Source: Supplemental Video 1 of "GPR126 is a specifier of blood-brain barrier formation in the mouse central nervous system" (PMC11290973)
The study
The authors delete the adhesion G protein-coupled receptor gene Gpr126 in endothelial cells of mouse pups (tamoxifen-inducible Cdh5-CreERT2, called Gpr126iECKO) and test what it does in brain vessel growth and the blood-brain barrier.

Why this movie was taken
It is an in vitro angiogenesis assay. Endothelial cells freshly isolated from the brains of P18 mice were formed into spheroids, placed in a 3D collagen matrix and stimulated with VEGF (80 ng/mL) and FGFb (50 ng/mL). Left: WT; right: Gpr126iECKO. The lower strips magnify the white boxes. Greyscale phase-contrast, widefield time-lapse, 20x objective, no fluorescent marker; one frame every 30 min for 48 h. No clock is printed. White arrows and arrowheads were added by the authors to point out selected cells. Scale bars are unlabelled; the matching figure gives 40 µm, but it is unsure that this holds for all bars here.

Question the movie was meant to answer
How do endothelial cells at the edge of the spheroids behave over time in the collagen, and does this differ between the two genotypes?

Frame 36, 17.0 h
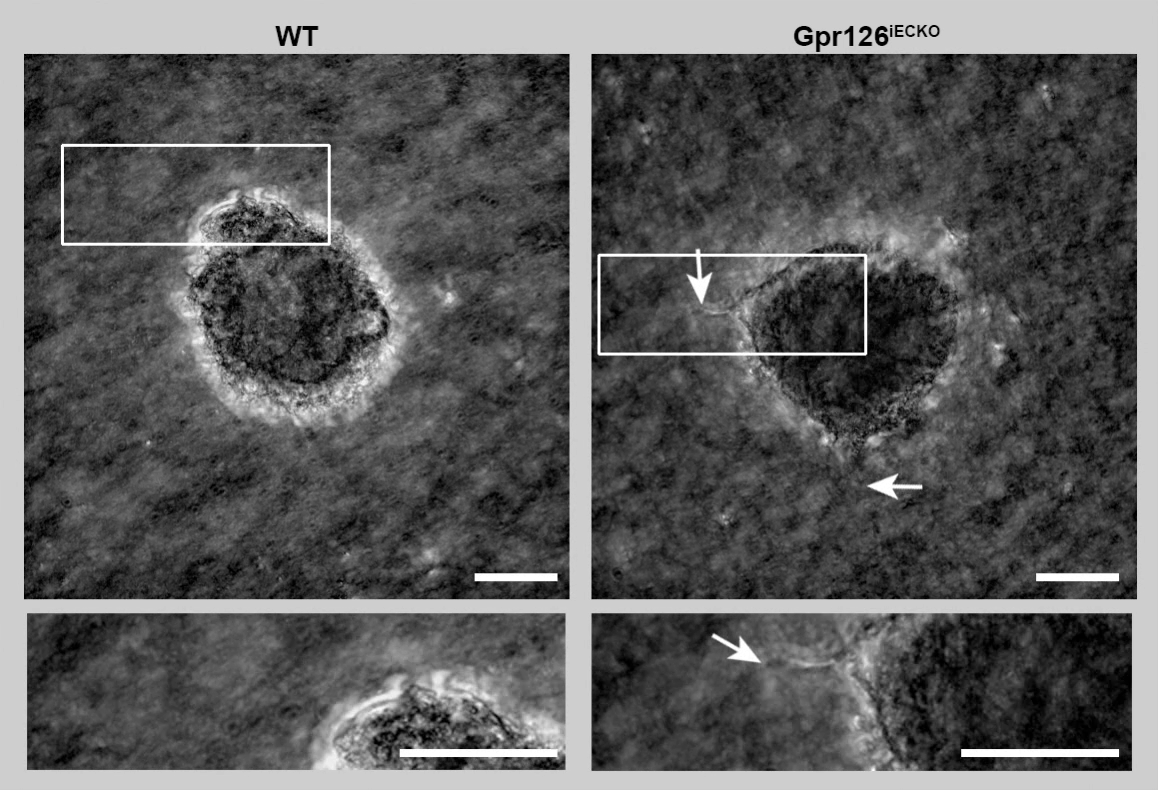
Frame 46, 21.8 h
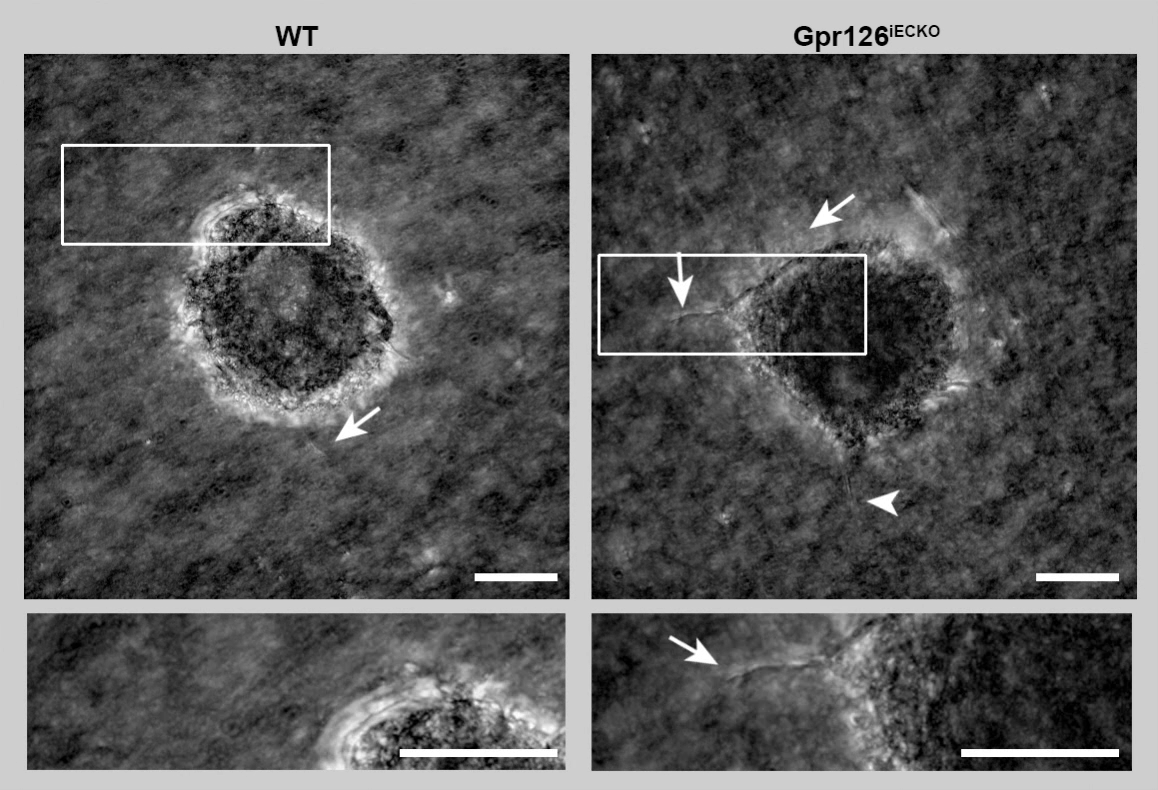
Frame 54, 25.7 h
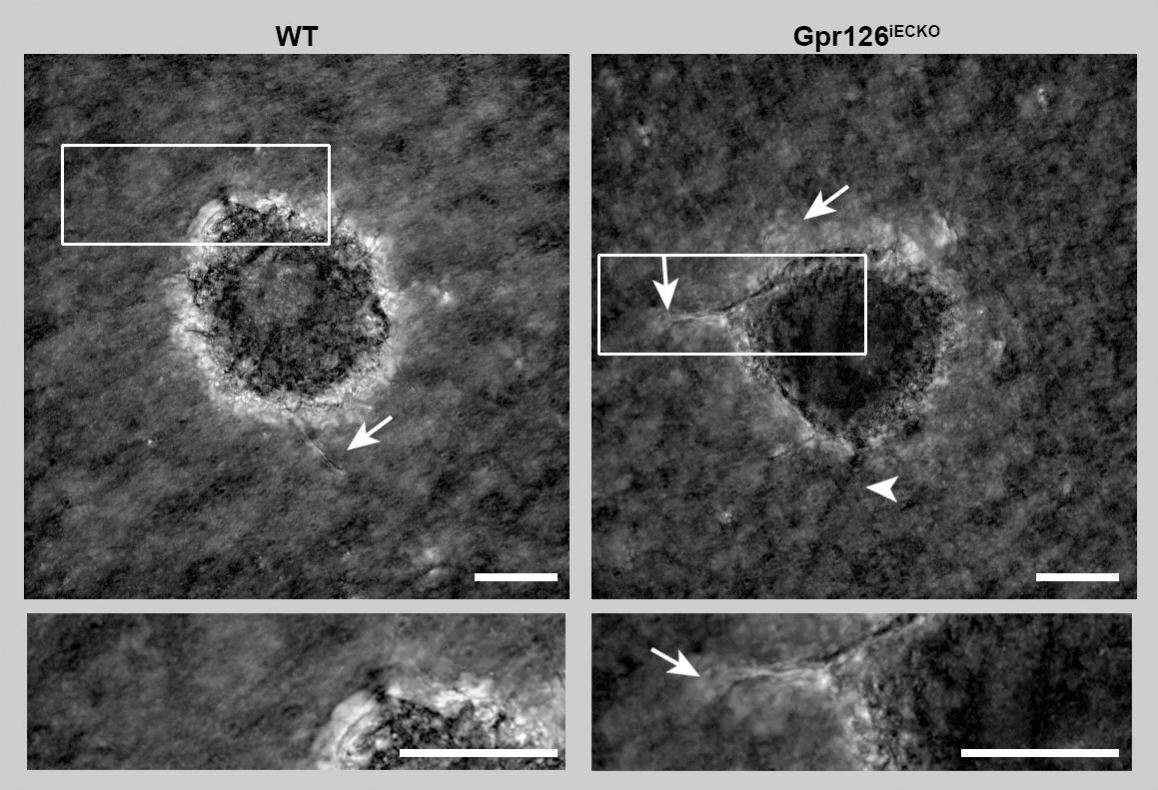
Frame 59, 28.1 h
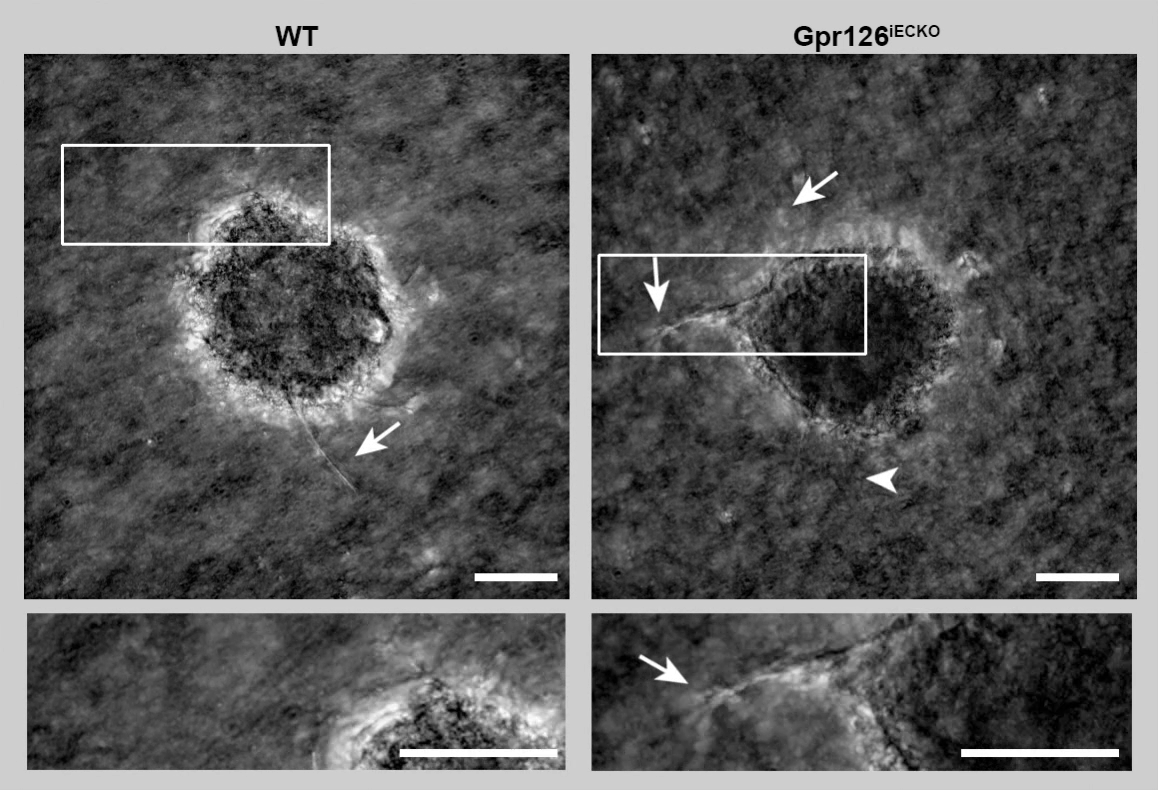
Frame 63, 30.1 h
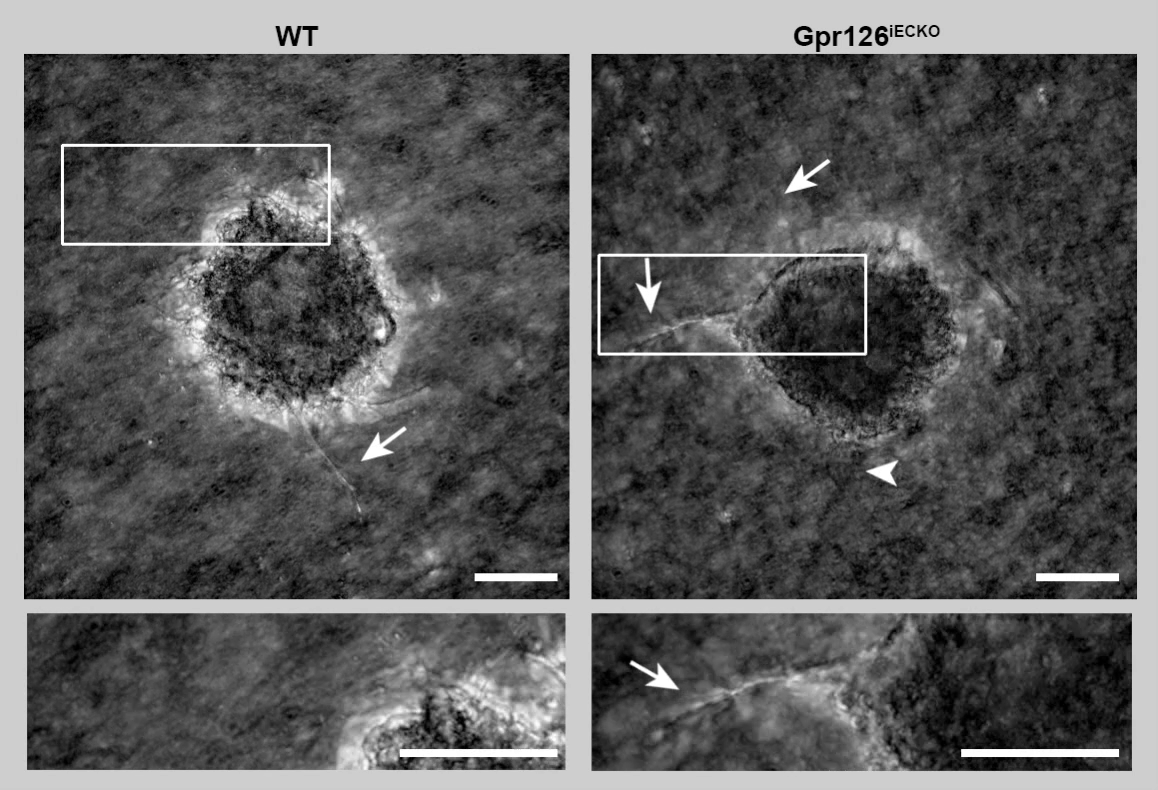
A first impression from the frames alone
Starting a protrusion and maintaining it come apart: the mutant invades first, then loses ground while WT accumulates sprouts. Seen: the mutant left leader lengthens from about 15 h, shortens from about 37 h and is a stub by 45.6 h. WT has its first clear process only at about 24 h but ends with several long ones. A simple gain or loss of invasiveness would not predict this crossover. Inference: GPR126 may be dispensable for protrusion, or even restrain it, yet be needed for adhesions or stalks to mature. The movie has one spheroid per genotype, so the link to the gene is unproven.

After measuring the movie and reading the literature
Early mutant lead is probably one spheroid's chance
In this film the clump of brain vessel cells lacking GPR126 sprouts first and later loses its marked sprouts while the normal clump catches up, but the authors' plot over 12 clumps of each kind shows the mutant average lower at every time point, and its late decline is already in their paper.

What cannot be tested comes first: there is one spheroid per genotype, no second movie, and no published onset or lifetime for individual sprouts.

Within this pair the crossover is real. A motion score around each spheroid, with arrows masked, puts the mutant ahead from about 9 h and WT at twice the mutant by the end (21% against 10%). Both facts hold at 9 of 9 settings, although the crossing moves between about 25 and 41 h. The mutant's overall score levels off and hardly falls, so the loss concerns its marked sprouts. Of three marked mutant processes none remains evident at 48 h; of six marked WT processes four do. Some times need moving: the mutant left leader emerges at about 12-13 h, and the WT lower process is visible by 17 h, not 24 h.

The contrast is less clean than the arrows suggest. The mutant leader shortens for about 7 h and then breaks into pieces near 44 h, one lying beyond the arrowhead. Fixed debris stays in focus, but a single sprout could still tilt out of the plane. A WT tuft also vanishes, a WT leader separates from its spheroid, and a mutant cell escapes into the gel late.

The first reader's interpretation has two halves. Early restraint or dispensability finds no support beyond this pair: Figure 4H, from 12 spheroids per genotype, shows a lower mutant mean at 4 of 4 times, and Figure 4G about half as many sprouts. The 12 and 24 h differences carry no stars, so slower starting is likely but not proven. The filmed WT spheroid has no evident sprout at 12 h, when its group averages about 370 um, so it is probably a late starter; that is inference. Late loss is supported at group level, since the mutant mean falls between 36 and 48 h while WT rises, but the authors already plot it and call it regression. Summed length cannot show whether each sprout lives shorter. Their integrin-trafficking data offer a cause that has not been tested on sprout loss.

Outside this paper, the nearest result is endothelial c-Src loss, in which sprouts still advance but repeatedly reverse through poor matrix adhesion (PMC7157583). Advancing and holding ground were thus already known to be separable.

What is left as new is the early lead of one mutant spheroid, which the group means do not support. Blinded onset and lifetime per sprout would settle it.

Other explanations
1. GPR126 is dispensable for, or restrains, protrusion but is needed to maintain it (first reader). For: 1 filmed pair; 3 of 3 marked KO processes lost against 4 of 6 marked WT ones kept; KO decline in Fig 4H. Against: lower KO mean at 12 and 24 h (not starred), sprout number halved, fewer retinal tip cells, slower wound closure. Restraint about 3%; dispensable about 10%. A group-level late loss by itself is likely (about 75%) but published; whether it is shorter lifetime of each sprout is untested.
2. The left leader's end is breakage, death or leaving the plane rather than pure retraction. For: pieces at frames 92-93; one widefield plane. Against: about 7 h of progressive shortening first, and steady focus on fixed debris. About 30% as a contributor; no death marker.
3. Ordinary turnover in both genotypes, with arrows selecting the contrast. For: a WT tuft vanishes, a WT sprout separates, a KO cell escapes. Against: Fig 4H means diverge at 36-48 h. About 15% as the whole account.
4. Drift, focus or display artefact for the crossover: under 3%; holds at 9 of 9 settings and the processes are seen directly.

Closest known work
Nearest: PMC11290973 (source, opened). Same spheroids; reports regression and lower KO length; gives no onset or lifetime per sprout.
PMC7157583 (passages opened): c-Src-deficient endothelial sprouts in live metatarsal explants still move forward but often reverse, with unchanged total speed and less net advance, attributed to poor focal adhesion. Same split between advancing and holding ground; different gene and assay.
PMC11711618 (passages opened): BMPR2-deficient spheroids sprout less and lack tip cells; no growth-then-loss in the passages read.
PMC8589310 (passages opened): endothelial Gpr126 deletion with normal heart development; no sprout dynamics found.
PMC6946139 (abstract only): growing and retracting protrusions in cultured sprouts are normal on a seconds-to-minutes scale.
Left as new: only the early lead of 1 mutant spheroid, which the group means do not support.

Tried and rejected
Static-texture difference from early frames: rose over the whole field with gel drift, discarded. Strip kymograph: the clean diagonal was the moving arrow; remasked in a check. Registered motion score: registration failed in KO at about 12-30 h and in the last WT bin, discarded; rerun unregistered and varied over 9 settings. WT debris focus check: spoiled by an arrow. Scale: a 40 um bar would make each panel about 264 um wide, while a full 20x camera field is usually nearer 660 um, so bars may be 100 um (inference); lengths are given in bars.

